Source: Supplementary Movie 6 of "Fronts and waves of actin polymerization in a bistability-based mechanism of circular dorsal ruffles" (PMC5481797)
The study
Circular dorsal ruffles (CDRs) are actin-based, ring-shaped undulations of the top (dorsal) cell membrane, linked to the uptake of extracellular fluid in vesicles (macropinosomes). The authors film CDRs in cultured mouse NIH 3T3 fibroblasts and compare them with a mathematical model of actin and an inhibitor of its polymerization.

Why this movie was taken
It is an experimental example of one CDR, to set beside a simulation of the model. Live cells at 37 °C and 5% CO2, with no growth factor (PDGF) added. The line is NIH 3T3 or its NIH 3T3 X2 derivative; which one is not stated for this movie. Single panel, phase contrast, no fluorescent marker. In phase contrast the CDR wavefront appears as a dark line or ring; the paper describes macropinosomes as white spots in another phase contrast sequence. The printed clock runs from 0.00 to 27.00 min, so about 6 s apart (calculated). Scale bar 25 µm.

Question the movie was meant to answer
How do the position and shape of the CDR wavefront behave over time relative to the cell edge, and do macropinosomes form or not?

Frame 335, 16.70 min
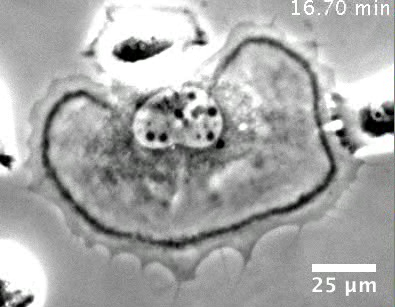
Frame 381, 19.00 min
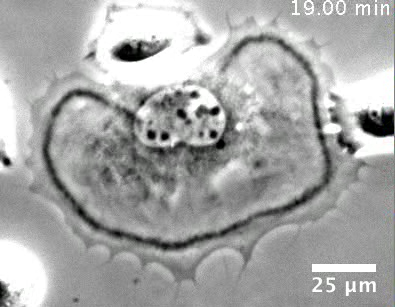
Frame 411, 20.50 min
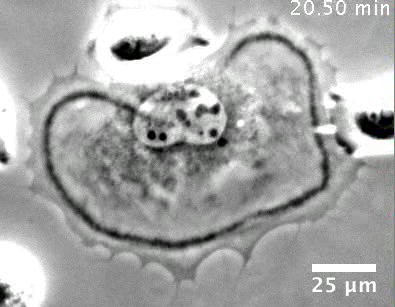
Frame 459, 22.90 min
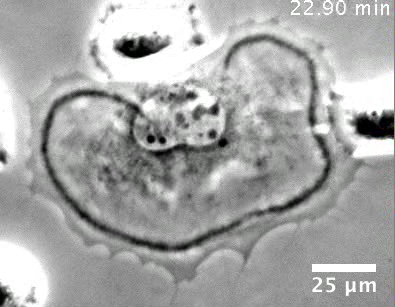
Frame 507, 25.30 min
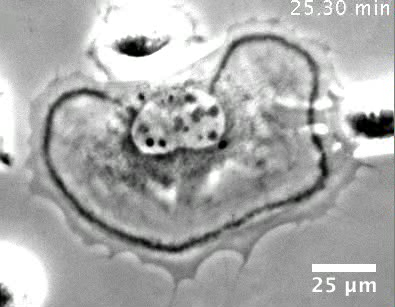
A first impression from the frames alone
The strongest ridge crossing over the nucleus coincides with a change in the nuclear and perinuclear relief. Seen: from about 19.5 to 23.7 min the left arm runs continuously across the nuclear border and bends toward the paired nucleoli. Around the same time the dark granule mass over the upper left nucleus thins to a sparse row, and the central nucleolus turns from a compact dark body into a paler, more elongated one. Over the movie the clear nuclear outline also becomes broader. Established: CDRs usually avoid the nuclear region. Inference: nuclear flattening or clearing of organelles may lower the barrier so dorsal cortex there can carry the wave; conversely the ridge could load and deform the nucleus. The notes give no reason why this crossing lasts longer than the earlier faint ones. A focus drift could also pale the nucleolus, and the receding neighbour halo could mimic the broadening.

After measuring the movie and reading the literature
Ruffle crosses nucleus while the nucleus slowly changes
In one fibroblast, a ring-shaped actin ruffle of a kind that normally avoids the nucleus ran over part of it for about five minutes while dark granules left that area and one nucleolus faded, but other nucleoli faded too and earlier crossings lacked the full change, so no cause can be read from the movie.

Circular dorsal ruffles normally treat the nucleus as a wall. In this one cell, whose ruffle is pinned along the edge, the free left arm goes over it. In a nucleus-fixed frame it reaches the left border at 18.7-19.0 min, its border end climbs about 8 µm by 23.5 min, its inner end bends toward the paired nucleoli, and it is gone by about 24.5 min. It is the longest of three crossing epochs; shorter arcs appear at about 0-2.6 and 4-10 min.

Granule mass over the upper left nucleus falls from about 11,400 at 17 min to near zero at 24 min, with a sparse row left at the upper rim. The central nucleolus pales from grey level 6 to 94 by 24 min and partly recovers. The nucleus widens by about 12% and two nucleoli separate by 16%. Elongation of the nucleolus is not specific; it measured the same at 6-9 min.

Is the nuclear change tied to the ridge? In the late epoch the main onsets fall within about half a minute. The counts are weak: central paling in 2 of 3 epochs, large granule loss in 1 of 3. The decisive control goes against a local effect. Two right-hand nucleoli, away from the ridge, also pale at 20-25 min, the upper right one also at 10-15 min without a clear crossing, while the left paired nucleolus darkens. Crossing epochs do not predict central paling beyond shifted controls (r=0.34, fraction 0.20; and r=0.16, fraction 0.32). One of seven windows, a body on the upper rim, does, uncorrected. Opposite changes also argue against simple defocus and fit a tilting, spreading, rotating nucleus.

Does a flatter nucleus admit the wave? It is not required: fronts crossed when the nucleus was narrowest and granules were present, and the late crossing ended when it was wide and clear.

I therefore favour coincidence of a CDR excursion with slow nuclear reorientation and granule movement, about 50%, with front-driven displacement of granules second at about 25%. Mechanism and nuclear height are untested. The two other experimental movies show fluorescence of other cells without a crossing.

The source uses this cell for edge pinning, and its authors told reviewers that CDRs strongly avoid crossing the nucleus. The nearest paper opened says crossings are rare. Actin protrusions deforming nuclei are known elsewhere. What remains is one timed example of a known rare event, with an unreplicated coincidence.

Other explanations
1) The moving front displaces the dorsal granular layer (about 25%). Seen for: granule band and bright zone move up together with the border end of the ridge; band y -29 at 18.5 min to -39 at 22.0. Against: band already fading from 17 min (39 at 17.0 to 58 at 18.5), before ridge entry, though mass was then still in its earlier range; large loss in 1 of 3 crossing epochs.
2) The ridge presses on or deforms the nucleus (about 10%). For: pair separation 13.7 px (19 min) to 10.4 (21) to 13.0 (27). Against: ridge tip can bias the centroid; the same dip at 12 min; nucleoli far from the ridge pale as well.
3) A flatter or clearer nucleus lowers the barrier and admits the wave (about 10%). For: widening and granule fading begin before entry. Against: crossings at 0-2.6 and 4-10 min occurred with the nucleus at its narrowest and granules present; the late one ended with the nucleus wide and clear. So widening is not necessary.
4) Plain focus drift or neighbour halo (about 5%). Against: nucleoli change in opposite directions and internal landmarks separate.

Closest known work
Nearest, opened: PMC4289068 (same group, 2015): CDRs generally avoid the nucleus, 'we rarely saw CDRs crossing it'; stalled fronts oscillate near the edge. Same: rare crossing, stalling. What is left as new: a timed description of one crossing with repeated earlier ones, and an unreplicated coincidence with granule loss and nucleolar paling.
PMC5481797 (opened): nucleus as reversal boundary.
PMC8730821 (opened; perspective): F-actin-rich protrusions beside the nucleus reversibly widen it; apical protrusions in breast cancer cells precede apical nuclear deformation. Same: actin protrusion linked to nuclear shape. Different: not CDRs, measured deformation. The primary papers PMC6660367 and PMC6870954 could not be opened.
PMC3080874 (opened by word search, no match for nucleus).

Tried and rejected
My first draft called the paling local and favoured front-driven displacement at 55%; the nucleolus-by-nucleolus test shows right-hand nucleoli pale too, one of them at 10-15 min without a clear crossing, so I withdrew that. Plain focus drift: rejected as sole cause. Neighbour-halo broadening: rejected by landmark separation. Whole-movie coupling of central paling to crossings: not significant; weak test with 3 epochs. Elongation as a late change: rejected. Bright spot at 18.5 min: drifting debris. Central-nucleolus tracker slipped to its satellite after about 22.5 min, so fixed windows were used. Could not be run: nuclear height, F-actin at the front, replication.

